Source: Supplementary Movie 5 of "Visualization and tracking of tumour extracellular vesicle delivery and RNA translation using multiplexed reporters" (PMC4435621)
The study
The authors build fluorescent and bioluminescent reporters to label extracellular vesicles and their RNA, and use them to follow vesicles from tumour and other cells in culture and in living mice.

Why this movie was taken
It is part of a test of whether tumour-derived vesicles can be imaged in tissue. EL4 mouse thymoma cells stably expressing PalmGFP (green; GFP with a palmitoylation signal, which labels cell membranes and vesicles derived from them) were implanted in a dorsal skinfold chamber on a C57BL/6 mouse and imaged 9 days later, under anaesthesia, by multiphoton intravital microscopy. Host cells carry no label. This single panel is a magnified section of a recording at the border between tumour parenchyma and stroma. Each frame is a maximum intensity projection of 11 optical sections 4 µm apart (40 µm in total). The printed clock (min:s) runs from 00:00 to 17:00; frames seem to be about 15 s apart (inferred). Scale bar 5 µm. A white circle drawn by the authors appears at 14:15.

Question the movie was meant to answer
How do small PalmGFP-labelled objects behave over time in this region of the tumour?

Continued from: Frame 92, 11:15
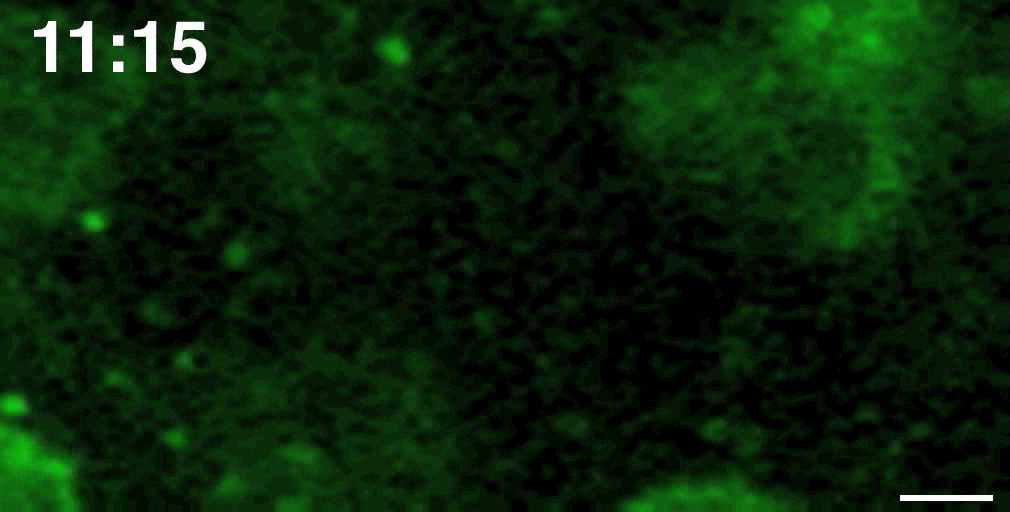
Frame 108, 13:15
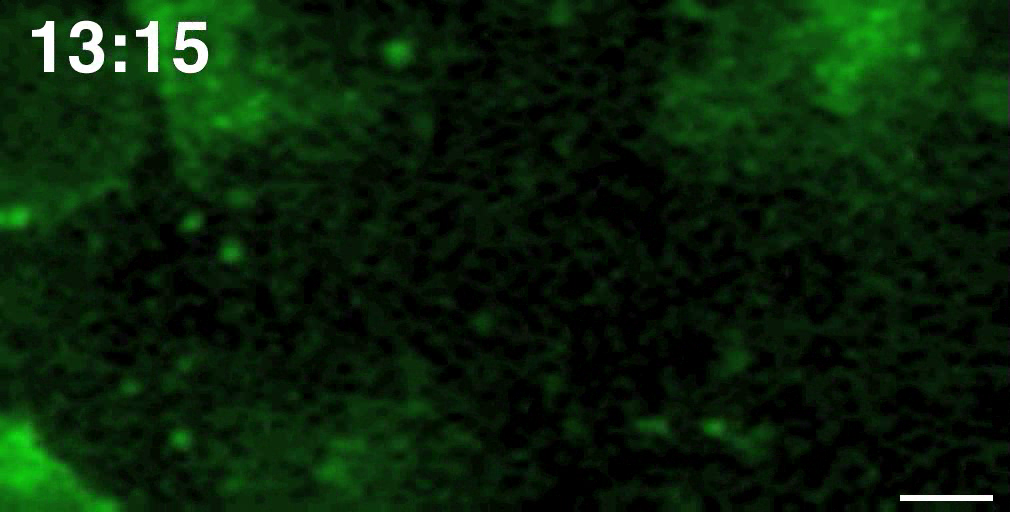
A tumour cell pushes in beside the large dim cell. At 12:15 it shows a pointed edge about 8 µm long, and by 13:15 a broad, mottled lobe borders the large dim cell across a narrow dark gap. Actin-driven protrusion is likely, though part of the cell may be rising into the sampled depth. Of the two puncta near its tip at 13:15, one is the anchored punctum that has long held this place; only the other, about 3 µm from it, is new, and its source is not visible.

The far-side cell's curved lower edge fades after 12:00 and retreats about 4 µm, the rimmed cell of the lower border withdraws from view, and the bottom-left cell spreads 2–3 µm, so cells are advancing and withdrawing independently.

Three puncta appear in a row beneath the large dim cell at 11:45, but by 12:15 they and the edge punctum are gone. The confinement I inferred there was therefore temporary. A bright punctum overlies that cell's lower margin at 13:00 and is there or close by at 13:15, while another shows briefly at its gap-facing edge; passage across the surface is as plausible as uptake.

In the gap, one punctum, if correctly matched, travels about 3 then 7 µm and ends elongated near a fixed one. Local flow or a host-cell carrier still fits, as anchored neighbours stay within about 1.5 µm.

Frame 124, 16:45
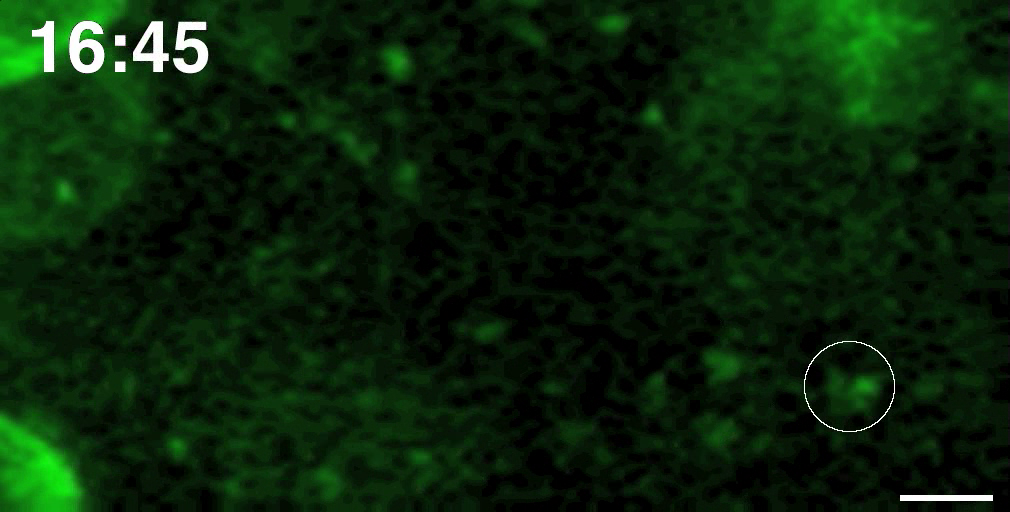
Material labelled with PalmGFP now crosses the gap as a small group, the clearest sustained transport in the recording. The circled puncta start beneath the large dim cell at 14:15, and two and a half minutes later they lie about 45 µm away. They go in bursts: individual 15 s steps range from about 1 to 10 µm, with near-halts before 15:00 and 16:30. Three bodies can be told apart at 14:15, 15:00 and 16:00, a few micrometres apart at most; at other times only one or two resolve. Anchored puncta barely shift, including one the group passes over at 14:45. Such persistence disfavours diffusion, and changing spacing argues against one rigid fragment. The mean pace of about 18 µm/min is within reach of a fast leukocyte: T cells are reported near 25 µm/min in lymph nodes but slower in tumours (PMC9913970). The fastest step, about 0.7 µm/s, fits interstitial flow better, which averages 0.6 µm/s in one healthy tissue and can be faster in tumours (PMC7295764). A carrier and a current both remain possible.

A punctum at the large dim cell's edge apparently crosses over it and lies just outside by 14:00, arguing against stable uptake. It is only about 2 µm from where the group is first circled, so it may belong to the group; shedding is not seen, and entry from beyond the field is also possible.

The intruding lobe thins to a wedge by 15:30 and disappears, by retraction or leaving the sampled depth. The large dim cell and the bottom-left cell round up, probably through cortical tension.

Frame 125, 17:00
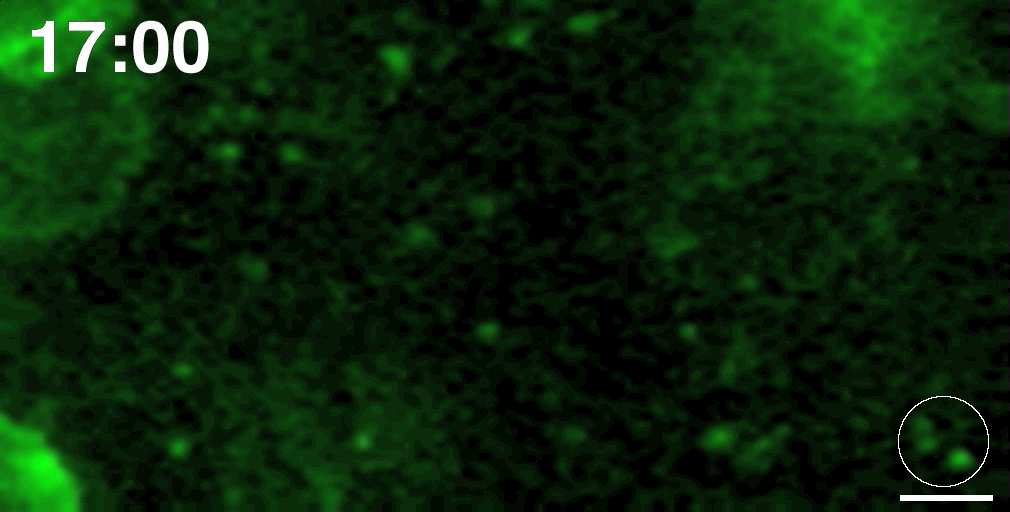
The circled PalmGFP material speeds up again and keeps its cohesion while loosening inside, as expected for several small bodies sharing one carrier or current. The group travels about 6 µm in 15 s (roughly 23–26 µm/min) after its near-halt before 16:30. It now resolves into one bright body and probably two dimmer ones about 2–3 µm away, the same number that could be counted at the start of its run. Changing spacing argues against a single rigid fragment. An unlabelled host cell would have to move at the upper end of leukocyte speeds reported elsewhere, so pulsed interstitial flow remains as plausible.

At least three puncta elsewhere stay within about 0.5 µm, again excluding bulk tissue drift. The punctum over the large dim cell is gone, while two lie in the gap at least 4 µm beyond its edge; identity is uncertain, but stable uptake is still not shown.

The recording thus ends with anchored, wandering and rapidly transported material coexisting; it establishes neither its origin nor delivery into cells.

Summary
PalmGFP marks the membranes of EL4 tumour cells and anything that buds or breaks from them. The material in this dark, unlabelled stroma is therefore tumour-derived, or was passed on from tumour cells. Some of it is anchored: sites at the upper and central gap persist from 00:00 to 17:00. They shift together by only about 1.5–2 µm, the scale of slow tissue drift. Other puncta wander locally, including a doublet that stayed beside a tumour cell for a while (09:15–11:15). Others cross quickly. A bright pair beneath a dim cell at 02:30 had left the field by 03:15, bright bodies crossed most of the gap between 05:15 and 07:30, and a circled group travelled about 45 µm in bursts from 14:15 to 16:45 and kept moving at 17:00. The tumour cells were active too. One extended a folded, probably ruffling margin that had collapsed by 06:45, and a central cell vanished by about 07:15, probably by leaving the sampled depth. A rimmed cell on the lower border receded, probably returned after 08:15 and withdrew again. Fluid currents, host-cell carriers and matrix tethering probably act together.

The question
The movie answers it partly. It shows clearly that small labelled objects do not behave uniformly. Some hold position throughout (compare 00:00, 09:15 and 17:00), some jostle within a few micrometres, and some travel far in bursts, sometimes as groups (02:30–03:00, 14:15–17:00). Anchored neighbours rule out whole-tissue drift as the cause of the long movements. Several puncta cross tumour-cell outlines without staying, so stable uptake is not demonstrated. Release is not seen either. Intervals of about 15 s leave fast matches uncertain, and projecting 40 µm of depth hides vertical movement. Blur prevents separating vesicles from larger fragments by size. In the paper's companion recording of EL4 tumours with soluble GFP, the dark areas hold roughly six to twelve times fewer such puncta, which favours membrane-rich vesicles over cytoplasm-filled fragments; but it is a different tumour with different display settings.

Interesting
1. A punctum against the edge of the very bright lower tumour cell at 00:00 is hidden while that cell spreads. One reappears within 1 µm of the same place once the cell withdraws around 02:30, and it stays there to 17:00, sharing the other anchored sites' drift. It may be matrix-bound residue, such as a migrasome (a vesicle formed on retraction fibres; PMC11473597), or material in a host cell. Persistence is well supported; the identity is a guess. Labelling collagen and macrophages, with correlative electron microscopy, would separate these.

2. Bright bodies travel in groups a few micrometres apart, suggesting a shared carrier or pulsed interstitial flow. Peak speeds of about 0.7–0.9 µm/s lie within reported interstitial flow (PMC7295764) and above usual T-cell speeds (PMC9913970), which leans toward flow. Several of the longest runs cross the gap the same way, but the puncta as a whole show no clear directional bias, so a steady current through the whole gap is not supported. Fluorescent host leukocytes and co-injected inert beads would test it: beads should follow the same bursts only if flow drives them.

3. A punctum at the corner of the folded margin brightens around 05:15, then a similar body leaves and crosses the gap while the margin is still spread; the margin collapses into a compact body only about a minute later, by 06:45. Protrusions might shed large fragments, but the collapse did not cause this one to leave. Confidence is low, since no neck was seen. Faster volumetric imaging with an actin reporter, plus local actin inhibition, could test this.

